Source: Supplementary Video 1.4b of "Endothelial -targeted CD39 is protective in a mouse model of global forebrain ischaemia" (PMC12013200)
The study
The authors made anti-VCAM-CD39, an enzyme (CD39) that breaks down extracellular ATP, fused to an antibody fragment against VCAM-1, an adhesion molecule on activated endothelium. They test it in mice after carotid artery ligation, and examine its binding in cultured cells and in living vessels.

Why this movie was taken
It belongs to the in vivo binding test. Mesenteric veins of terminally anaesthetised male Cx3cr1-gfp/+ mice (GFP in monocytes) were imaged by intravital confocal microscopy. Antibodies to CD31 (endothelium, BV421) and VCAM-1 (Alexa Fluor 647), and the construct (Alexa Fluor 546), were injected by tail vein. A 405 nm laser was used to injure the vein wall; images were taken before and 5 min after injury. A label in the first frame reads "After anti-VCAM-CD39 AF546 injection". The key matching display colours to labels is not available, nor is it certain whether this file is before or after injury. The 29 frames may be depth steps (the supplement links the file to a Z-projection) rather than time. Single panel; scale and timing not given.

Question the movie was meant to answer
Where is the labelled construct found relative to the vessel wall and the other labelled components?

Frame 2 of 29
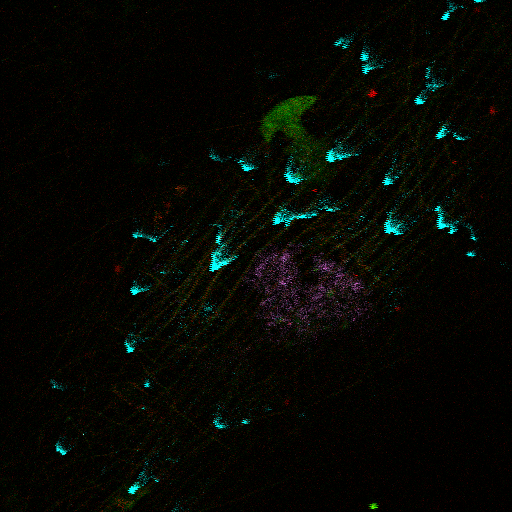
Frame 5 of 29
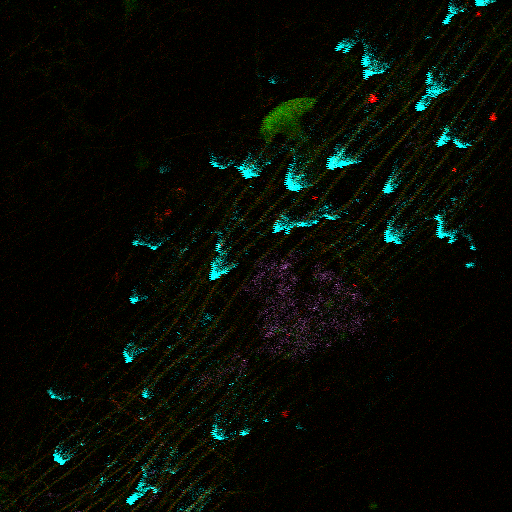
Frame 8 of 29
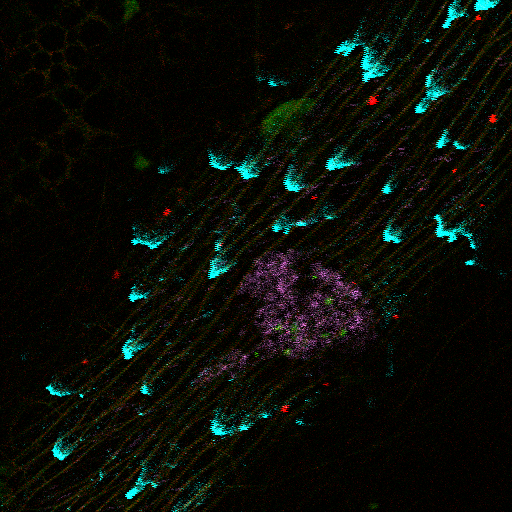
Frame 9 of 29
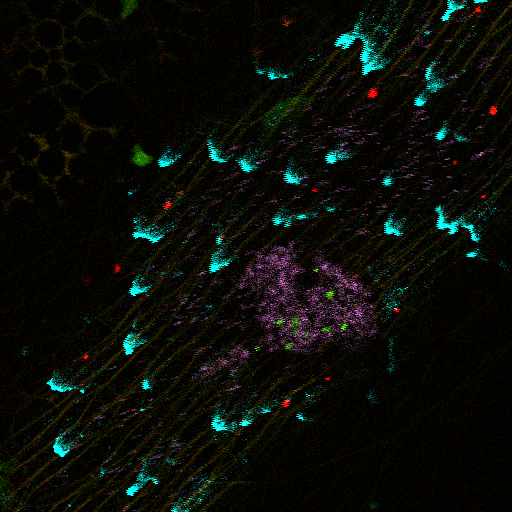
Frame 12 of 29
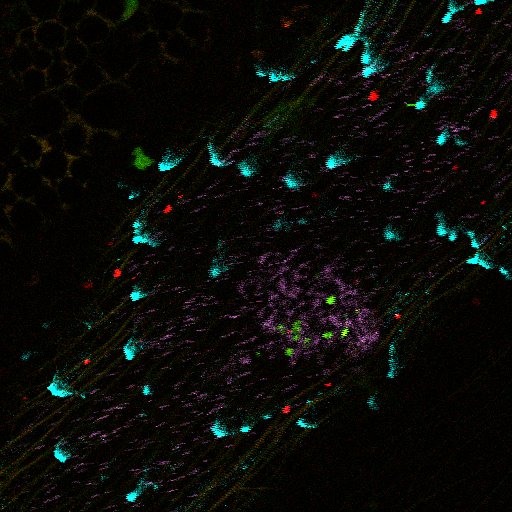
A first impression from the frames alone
Patches look like V-shaped ends of cells, all pointing the same way along the vein. Seen: most patches have a dense, sharp end and one or two diffuse arms running back along the elastic fibres, with the same polarity across the near wall. Some form a V or L rather than a comet. Inference: a V is what the downstream tip of a spindle-shaped endothelial cell would give if label built up where its two side borders meet. If scanning ran in the usual line order, the streak tilt puts the sharp ends downstream. Possible causes are planar polarity of the cell, drag of flow on mobile antibody-bound surface proteins, or tethers left upstream of an arrested cell. The serrated edges are scan or motion artefact and limit shape analysis.

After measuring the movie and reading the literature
Vein-wall label gathers at one cell end
In two image stacks of living mouse veins, patches of a label thought to mark the vessel lining nearly all point the same way along the vein, and in the sharper stack some are hollow V shapes like the pointed, probably downstream, ends of lining cells; what gathers the label there is untested.

Endothelial cells in a vein are long and lie along the flow. If a label on their surface gathers at one end, it should appear as a bright point with two arms running back along the side borders: a V.

First, what is missing. No second border marker, stopped flow, fixed tissue or uninjured vein is available, so that these are cell ends is inferred, and why label sits there is untested.

The shared direction is real in the two stacks examined. Here 33 of 34 near-wall patches have their faint side to the upper right, or 23 of 25 in a stricter set, against fibres at 54 degrees. It holds in both halves of the wall, 12 of 12 and 11 of 13, and random points do not show it. Left-right asymmetry of the red spots reverses between even and odd rows, as a scanning effect should; that of cyan does not. So scanning roughens the edges but does not make the polarity. The exact axis is less secure: some measures give nearly horizontal offsets, and direction varies with depth.

"V-shaped" is overstated for this movie: two arms were resolved in 1 of 26 patches. The companion, 1.4a, is the stronger case. All 7 large patches share the direction, 3 of 9 have two arms about the axis, and six Vs picked by eye are hollow about 9 micrometres upstream of the tip, though that test is lenient. Whole leukocytes do not look like this, but small comets could still be cells with tethers.

Is the sharp end downstream? Moving-cell streaks tilt the same way in 8 of 8 and 20 of 21 cases, meaning leftward flow if lines ran top to bottom. Independently of scan order, clot material trails on the down-left side in both stacks. Probably yes; the paper does not say.

The source text and supplement legends do not mention the pattern, and main Figs 1 and 4 do not show this experiment. Supplementary Fig 1.3 could not be displayed. The nearest paper opened shows VE-PTP at the downstream pole, including in vena cava; caveolin-1 behaves likewise. What is left as new is an injected label, probably anti-CD31, doing so in a living mesenteric vein: a new case of a known kind.

The colour key is itself doubtful, since violet, said to be VCAM-1, marks flowing platelet-like streaks. Flow drag, active polarity and uneven antibody access all predict the same picture. Stopping or reversing flow, labelling after fixation, and a second junction marker would decide.

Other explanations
1. Scan or detector artefact sets the polarity: about 7%. For: core offset nearly horizontal by some measures. Against: no flip with row parity while red flips; oblique V arms.
2. Whole leukocytes with upstream tethers: about 15% for the comets. For: compact head plus tail, and most patches here are not Vs (1/26). Against: hollow V outlines in 1.4a. Not excluded for each small comet.
3. Flow drag on mobile antibody-bound protein; 4. active cell polarity, as for VE-PTP or caveolin-1; 5. better antibody access at a raised or overlapping cell end. All predict the same picture; no measurement here separates them.
6. Laser-injury response only: possible, about 15%; patches well away from the clot argue weakly against it, and no uninjured stack is supplied.
7. Cyan is not CD31: about 25%. Violet, called VCAM-1 in the legend, marks flowing platelet-like streaks and the clot; the same group's earlier method used a far-red platelet antibody; and platelets, which carry CD31, show no evident cyan (G/R 0.52 in both files).

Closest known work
Nearest, opened: PMC10774230. VE-PTP is concentrated in the downstream half of endothelial cells in mouse aorta and vena cava, in a mosaic of cells. Same: downstream pole, including a vein. Differs: another protein, stained in whole mounts, large vessels.
PMC10086590 (opened): VE-PTP moves to the downstream pole in aorta and in HUVEC under flow, diffusely downstream by 5 min. Differs: protein and vessel; not an injected label.
PMC11213468 (opened): caveolin-1 at the downstream end in aorta and flow-aligned cultured cells including HUVEC; cites NOTCH1 and VE-PTP. Differs: protein, arterial.
PMC8913794 (opened): same laser-injury mesenteric-vein rig, BV421 anti-CD31 as a reagent; passages read describe no CD31 pattern; its supplementary figures not seen.
PMC3798183 (abstract only): Golgi and centrosome lie upstream of the nucleus.
Left as new: a label injected in life (CD31 if the key is right) gathered at one, probably downstream, end of cells in a mesenteric vein. Not found in ten searches.

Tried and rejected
Low-threshold patch direction in 1.4a (noise, R=0.10). Structure-tensor fibre angle (9 deg in 1.4a, wrong), replaced by rotation variance. Angular arm profiles from patch tips: do not separate V from comet here, since the reversed tip looks similar. Patch spacing as one patch per cell: 41 px here, 34 px (11 um) in 1.4a, but there is no scale for the main file and fragments inflate the count. Control objects: red spots gave no shared halo direction (R=0.28) but a peak-to-mass bias at -79 deg (n=13, R=0.74, offset 2.4 px against 3.3-3.6 for cyan), a direction unlike cyan; green cells gave none here and, in 1.4a, a weak method-dependent one (R=0.37, n=44; R=0.06; R=0.33).

